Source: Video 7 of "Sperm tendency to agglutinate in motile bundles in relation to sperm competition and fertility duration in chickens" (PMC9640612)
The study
The authors compare semen from Sharkasi (naked neck) and Dandarawi (normally feathered) roosters. They examine how far sperm agglutinate, how they swim and their dimensions, and ask whether these relate to sperm competition after artificial insemination with mixed semen and to how long hens stay fertile.

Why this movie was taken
It belongs to a dilution series in which semen from each strain was extended with Lake and Ravie diluent at ratios from 1:1 to 1:200 (v:v). This movie is cited for Sharkasi semen at 1:200, the highest dilution. Sperm are unstained and seen by phase contrast on an inverted microscope, so there are no colour markers; the bluish-grey tint carries no label information. It is a single panel. The methods give 30 frames per second for sperm-movement recordings; magnification and playback speed of this file are not stated, and there is no clock or scale bar. The closing logo is from video-cutting software, not part of the sample.

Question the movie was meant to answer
At this dilution, how are Sharkasi sperm arranged, singly or in groups, and how do they move?

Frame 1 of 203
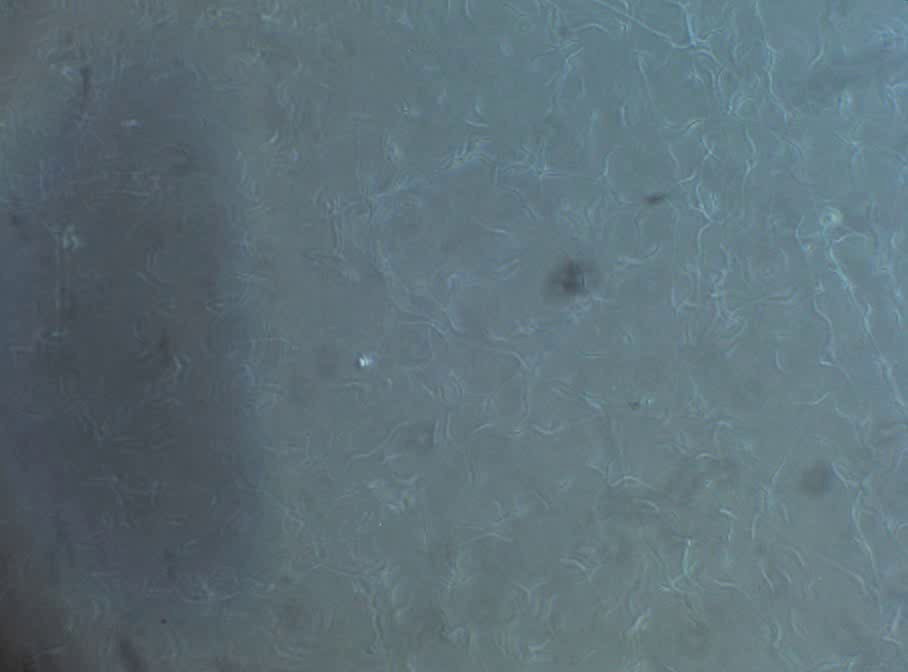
Fowl sperm are long, thin cells: a slender, slightly curved head with the acrosome at its tip, a short midpiece packed with mitochondria, and a long flagellum whose dynein motors bend the axoneme to drive the cell forward. In the hen, motile sperm must reach the storage tubules at the uterovaginal junction, so swimming ability and any tendency to travel together could affect competition and the length of fertility. Extending the semen 200-fold separates cells and dilutes seminal plasma proteins, testing whether Sharkasi sperm associate only because they are crowded or keep adhering when spread out.

Even at this dilution the sperm are not all dispersed. Many lie as separate short, curved profiles, probably mostly heads, since the fine flagella are hard to resolve by phase contrast here. Others line up into long, wavy, sometimes branching strands, clearest on the side away from the shaded area, where low contrast could hide cells. These strands extend well beyond the individual profiles, so they probably contain several sperm aligned along their length, although chance overlap or mucus-like threads could look similar. A single frame cannot show whether the strands hold together or move as units; coordinated displacement would support true agglutination.

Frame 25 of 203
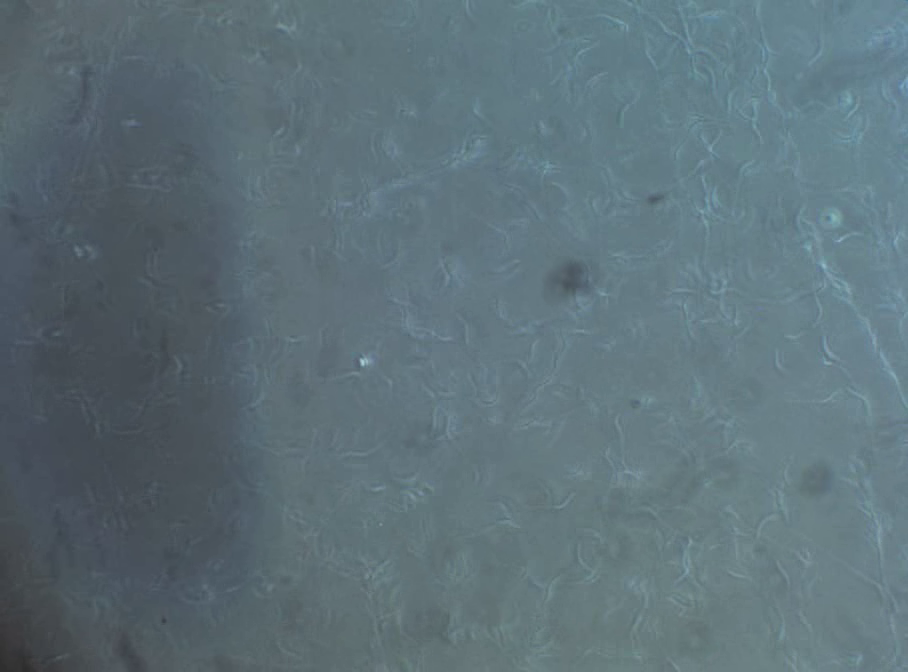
The sperm are actively motile, and the strands rearrange rather than behaving as fixed threads. Over 24 frames (about 0.8 s if playback matches recording), many short profiles shift, turn or change curvature while the round cell beside the main strand stays put, so bulk flow cannot easily explain the movement. Because many of these profiles flex, some are probably beating flagellar segments, not mostly heads as I suggested earlier.

The wavy strand next to that round cell draws into a longer, straighter line by about frames 13 to 16, its near end lying against the cell. At about frames 23 to 25 that end swings away from the cell and meets a curved sperm lying just to the side, while the stretch beyond becomes bent and frayed again. Sperm aligned side by side and pushing along a common axis could straighten the strand, as could tension on a shared sticky thread; the swing shows that it was at most loosely held at the cell. Meanwhile the looser network in the middle of the field loses continuity, through cells leaving or moving out of focus. Some associations therefore persist while others loosen, but no strand yet clearly travels as a unit.

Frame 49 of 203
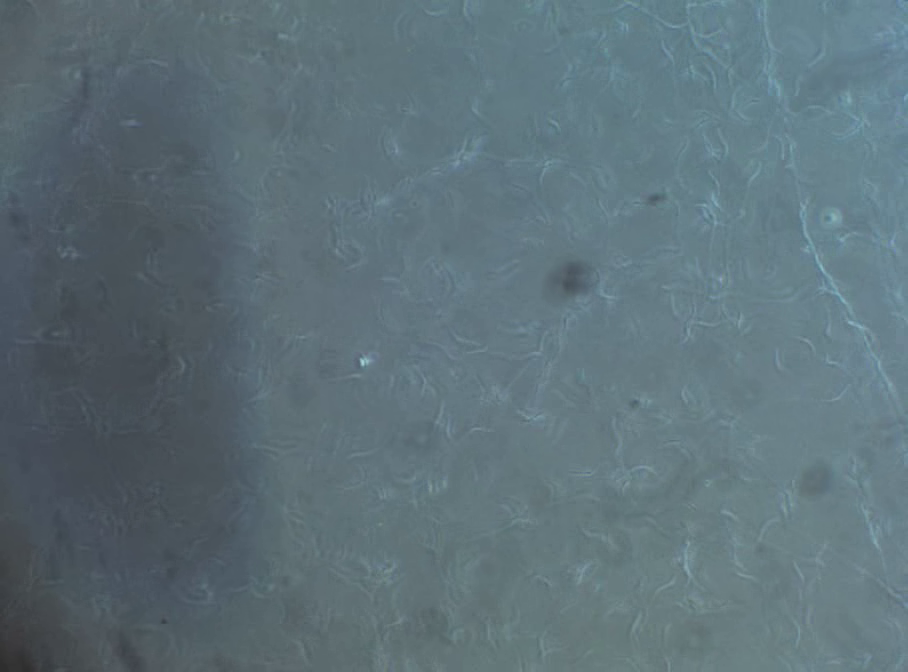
The sperm beside the round cell gather into a tighter, thicker bundle, so association is still being built at this dilution. Around frames 31 to 37, the loose, frayed end near that cell narrows and comes into line with wavy filaments beyond it. The bundle brightens as it thickens, with twisted-looking stretches that suggest several sperm wrapped side by side. At frame 49 its tip still ends just beyond the cell, and only a faint line crosses the gap to the filaments ahead, so the two are aligned rather than firmly joined. Beating cells that touch probably align through contact and fluid forces. In other recordings of Sharkasi semen, sperm come together, wrap around each other and stick in an adhesive substance that electron microscopy shows around the heads [PMC9338266]; this movie cannot show that substance.

A second, arched strand in the middle of the field also becomes more continuous, whereas the strand near the lower edge on the round cell's side breaks up. Growth is therefore local and reversible, or partly reflects movement through focus. Single sperm between strands keep flexing and turning. The main bundle remains beside the stationary round cell, reorganizing without clear net travel as a unit.

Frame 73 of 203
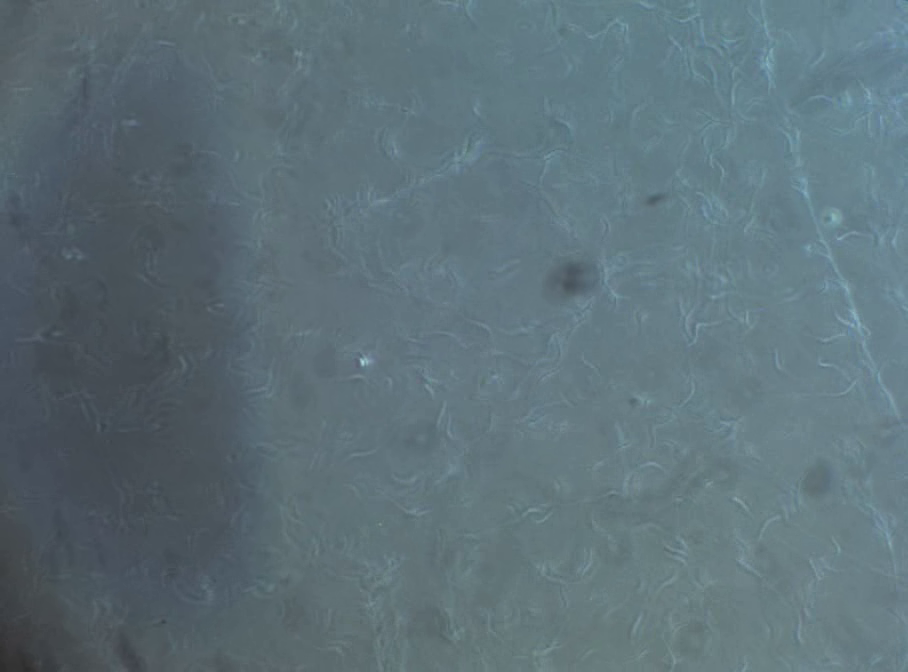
The leading tip of the main bundle pushes forward along its own axis. From about frame 53 its frayed end, with a few sperm splayed out like a brush, extends past the round cell by nearly one cell diameter by frame 73, narrowing the gap to the filaments ahead. As the tip zone brightens, the stretch beside the cell straightens and dims to about a third of its earlier brightness. This opposite change in neighbouring stretches suggests that sperm slide or pull forward along the strand, more than a focus change would explain. In other recordings of Sharkasi bundles, free heads at the front drag the rest behind them [PMC9338266]; whether the splayed ends here are heads cannot be resolved.

The bundle's body farther along keeps its place, so it lengthens at the front rather than moving as a whole. From about frame 61, curved sperm project more clearly from its far half, as if held at one end while the rest of the cell beats freely. They could be joining or peeling away, and neither is followed to completion.

Nearby, a V-shaped profile holds its place while neighbours flex, so some sperm outside the bundle are probably also stuck, perhaps to the glass. The lower strand I described as breaking up remains partly traceable, so its loss was incomplete.

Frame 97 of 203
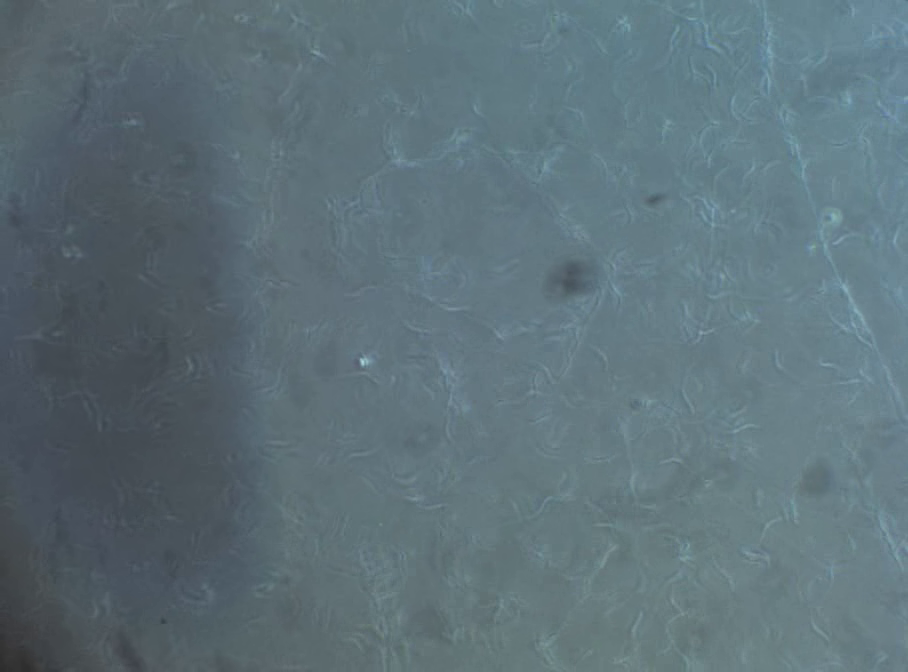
The main bundle joins up with the strand ahead of it. Its splayed tip keeps advancing until, between about frames 81 and 89, it meets the filaments beyond the round cell; by frame 97 one continuous, nearly straight line runs past the cell on both sides. The trunk also shifts sideways until it lies against the cell. Two sperm groups have therefore probably spliced end to end, which would let bundles lengthen without recruiting sperm one by one. Curved sperm still project from the far half, favouring sustained attachment over brief crossing.

Sperm in the middle of the field link into a looser network. The arched strand bows sideways from about frame 85, touches a curved sperm that had lain just outside it by about frame 89, and is kinked at that contact by frame 97, as if the sperm had stuck and were pulling on it. On the arch's other side, aligned profiles become a more continuous arm running toward a sperm cluster beside the dark blur. That blur sits in the same place in other recordings from this study, so it lies in the optics and cannot anchor the cluster.

Lateral bending without a break suggests a flexible, cohesive strand pulled by unbalanced flagellar beating. Many sperm elsewhere remain separate and keep changing shape, so association is still only partial.

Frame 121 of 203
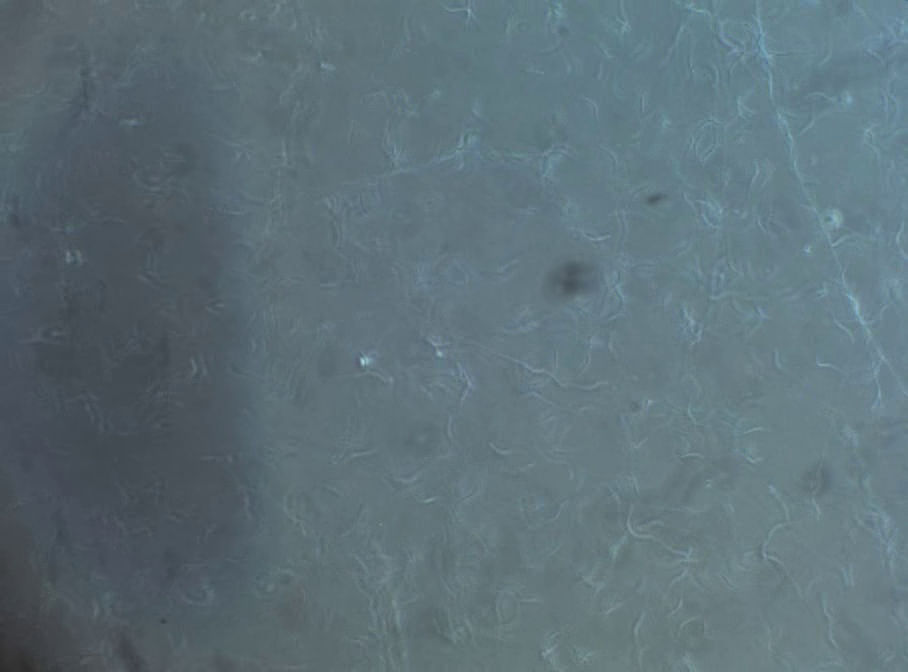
The main bundle holds together but splits locally into a fork. Along its far half, beside where curved sperm already projected, a distinct branch leaves the trunk by about frame 105. This branch stays attached through frame 121, when it hangs beside the trunk as a separate strand. The trunk also bows slightly sideways again. Uneven flagellar thrust in a flexible, adhesive strand could explain both; fraying of a sperm-coated thread is the alternative.

The arched network reorganizes too: its bowed side draws into a straight line by about frame 109, freeing much of the kink at the curved sperm. On the opposite side, just below the cluster beside the dark optical blur, sperm align from about frames 100 to 107 into a long strand bent like an elbow, one limb still reaching the cluster. By frames 118 to 121 that limb has come loose and the strand's end points outward. Linking and letting go therefore follow one another within less than a second. A small focus change could have helped reveal the strand, but its progressive change of shape argues for real movement.

Another sinuous filament appears nearer the lower edge. Linked groups and separate, flexing sperm still coexist, and the main bundle as a whole does not travel.

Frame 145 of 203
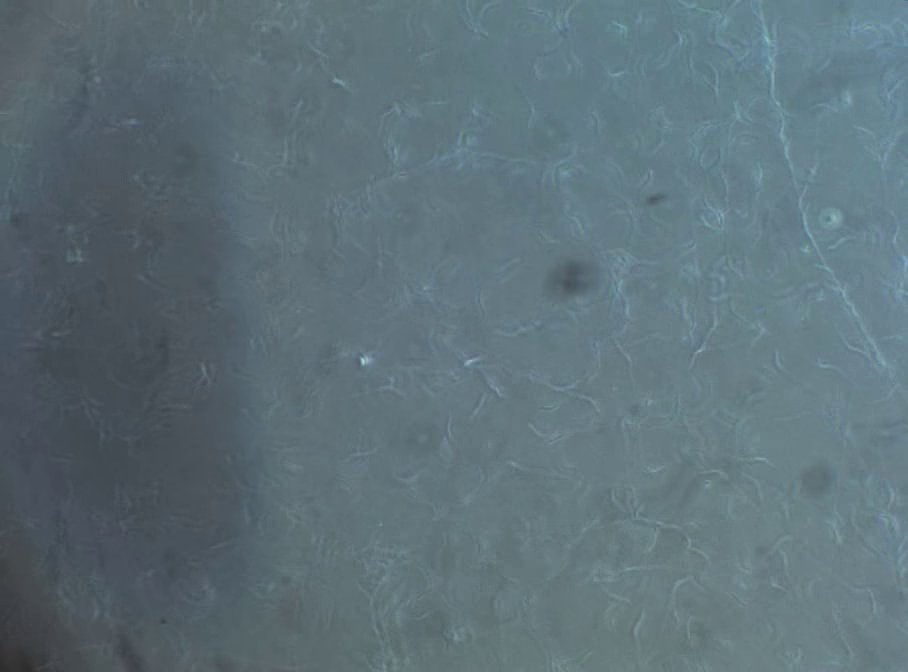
The main bundle shifts sideways as a connected strand while its far half reaches farther along its axis. Between frames 121 and 145 its middle bows away from the stationary round cell by about a third of a cell diameter or more, opening a visible gap, so that cell is not firmly anchoring it there. At the same time the dense part of the far half extends about one cell diameter farther from the round cell, and a curved sperm beside it glides the same way by about two thirds of a diameter, while a particle fixed beside the bundle does not move. The far half therefore does creep forward locally, although the bundle as a whole stays. The hanging branch fades by about frame 133 to a faint curved piece near the trunk's far end; it may have zipped back on, broken away or left focus. Sideways movement without rupture fits cohesive sperm under unequal flagellar thrust.

The strand below the cluster is nearly straight at frames 127 to 135, then turns wavy and patchy by frame 145. A bright particle at its end is carried more than one cell diameter with it, so the beating sperm tow the particle.

Near the lower edge, a hooked filament gives way to a branched arch by frame 145, and the neighbouring sinuous filament separates into shorter pieces. Two curved sperm between these groups and the bundle barely move, so they are probably stuck or weakly motile.

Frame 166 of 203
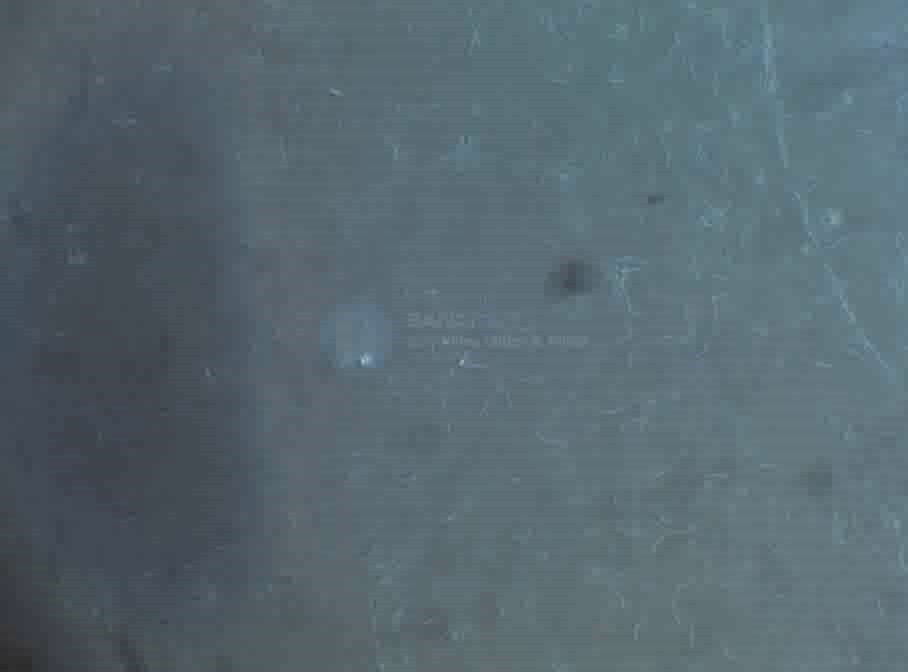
Sperm are still rearranging in the last live moments. The strand that had turned wavy by frame 145 draws out again into a long, nearly straight line by about frames 149 to 150 and stays so to frame 153. This takes under a quarter of a second if playback matches recording. Since the same strand was straight earlier, this is a slack chain pulled taut again, not a new link. The bright particle at its end drifts back by about half a round-cell diameter over frames 147 to 153, so it is a load on the strand and not a fixed anchor. Beating sperm pulling along a sticky strand could tighten it; tension in a sperm-coated thread would look similar.

Meanwhile, the branched arch near the lower edge changes shape and partly loses continuity, while the middle arch, the cluster beside the dark optical blur and the main bundle persist. Loosening and tightening thus continue side by side.

Sperm movement can be followed only to frame 153, about 5.1 s. From frame 154 the file holds one blocky still, which then fades under the logo, so the apparent loss of sperm and the stillness are not evidence of dispersal or arrested motility.

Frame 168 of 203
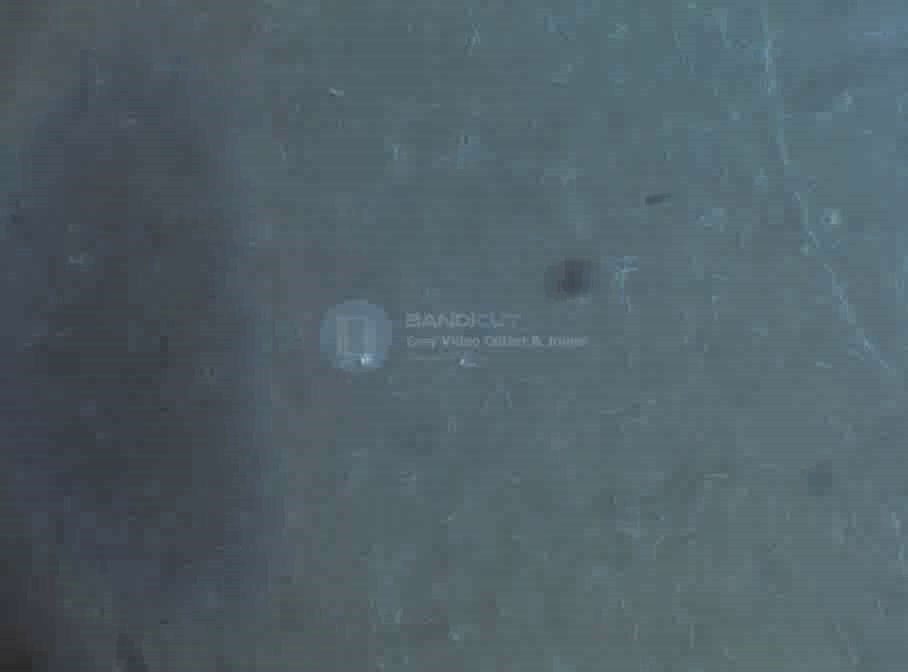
No time passes in the sample over these two frames: they are a fading copy of the still held since frame 154. The main bundle and the sperm cluster stay exactly where the last live frame left them, so their stillness reports nothing about adhesion, dispersal or motility.

The movie's evidence therefore rests on the frames up to 153. At 1:200, Sharkasi sperm occur both singly and in flexible strands that bend, fork, tighten and join end to end. The main bundle extends at its ends without travelling as a whole. Crowding alone probably does not explain strands that last this long, which favours adhesion between sperm. An adhesive coat around bundled Sharkasi sperm is known from electron microscopy [PMC9338266], but this movie cannot identify the binding material or show any effect on fertility.

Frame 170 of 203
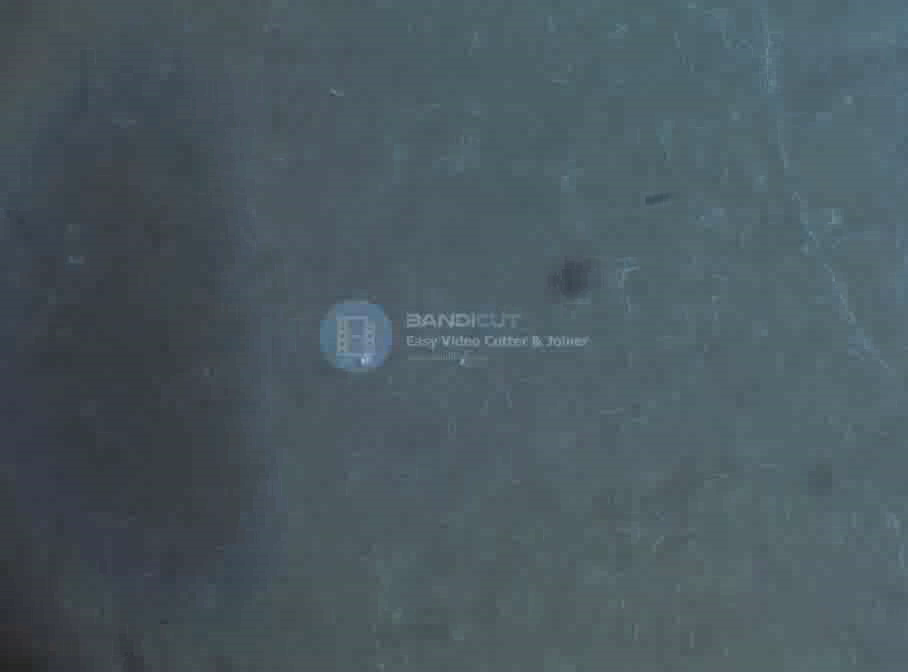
No sperm behaviour is recorded over these two frames, because the same still goes on fading. The main bundle looks patchier near the round cell and a short profile toward the lower edge changes outline, but in a held picture such changes come from compression, not from joining, detaching or a beating flagellum. The faintness of single sperm likewise says nothing about whether they are beating. The earlier picture stands: single sperm coexist with flexible, persistent strands that are probably adhesive.

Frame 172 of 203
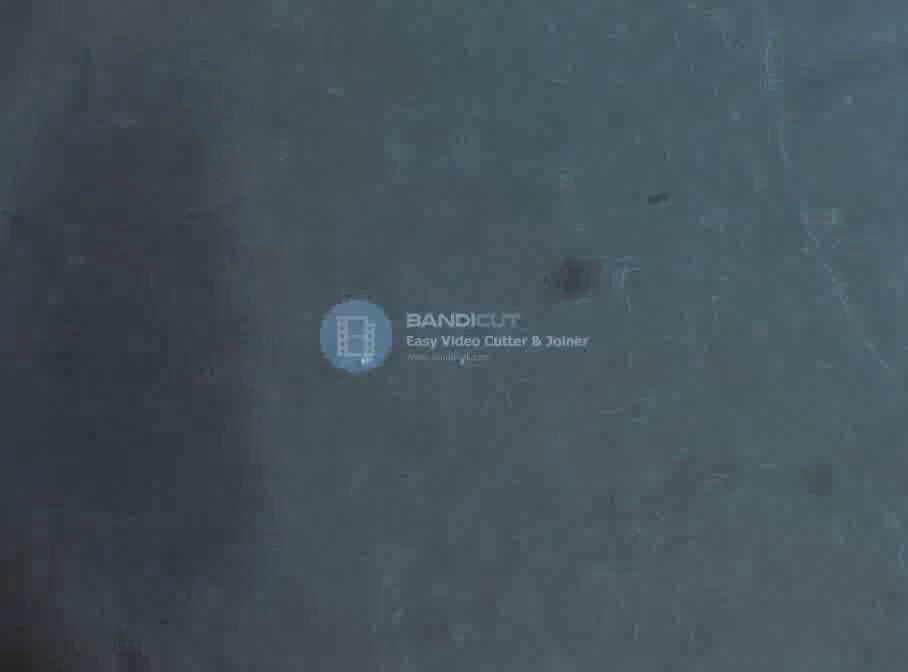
No sperm behaviour is recorded over these two frames, because the same still goes on fading. Apparent gaps in the main bundle and the middle arch are lost contrast in a held picture, so they are not sperm detaching. These frames neither strengthen nor weaken the case for adhesion between sperm.

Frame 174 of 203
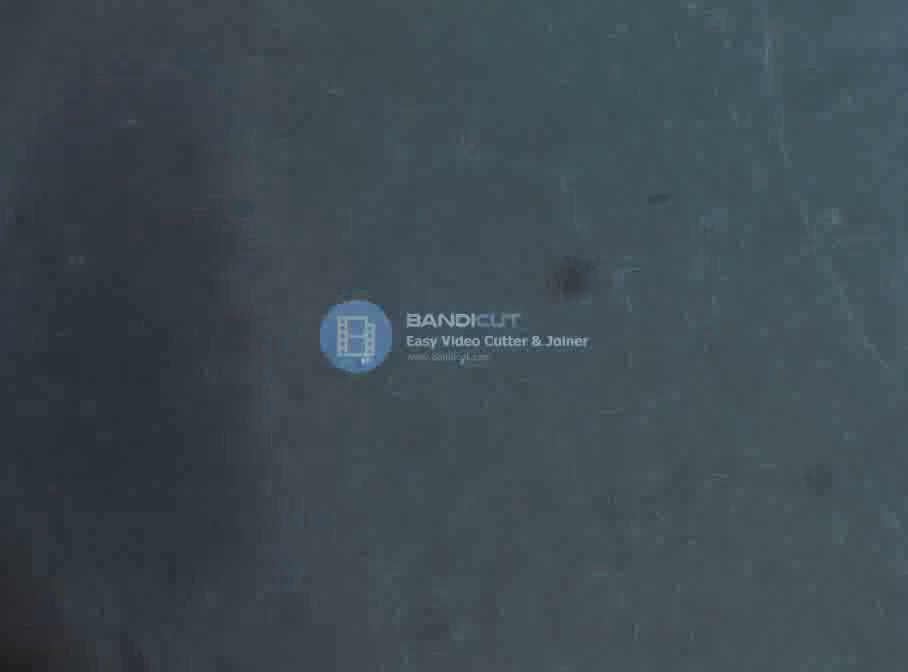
No sperm behaviour is recorded over these two frames, because the same still goes on fading. The main bundle, though dimmer, keeps its course on both sides of the round cell simply because the picture is held. The gap that seemed to open just before that cell is compression detail coming and going, and the disappearance of single sperm says nothing about dispersal or motility.

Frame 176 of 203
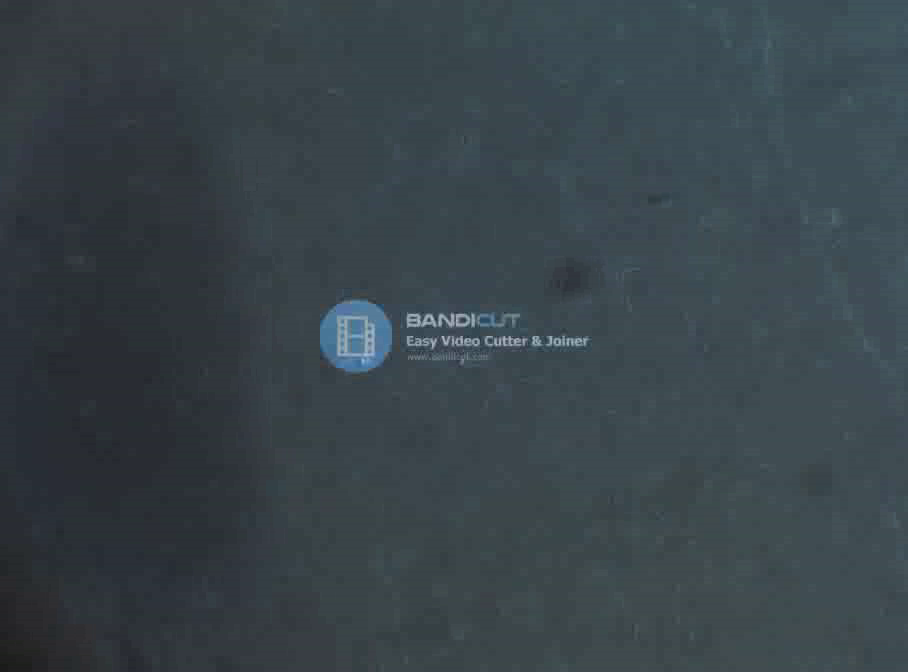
No sperm behaviour is recorded over these two frames, because the same still goes on fading. Pieces of the main bundle remain in line on both sides of the round cell, and the patchy stretch before the cell is lost contrast. Neither beating nor adhesion can be judged, so the frames up to 153 remain the evidence.

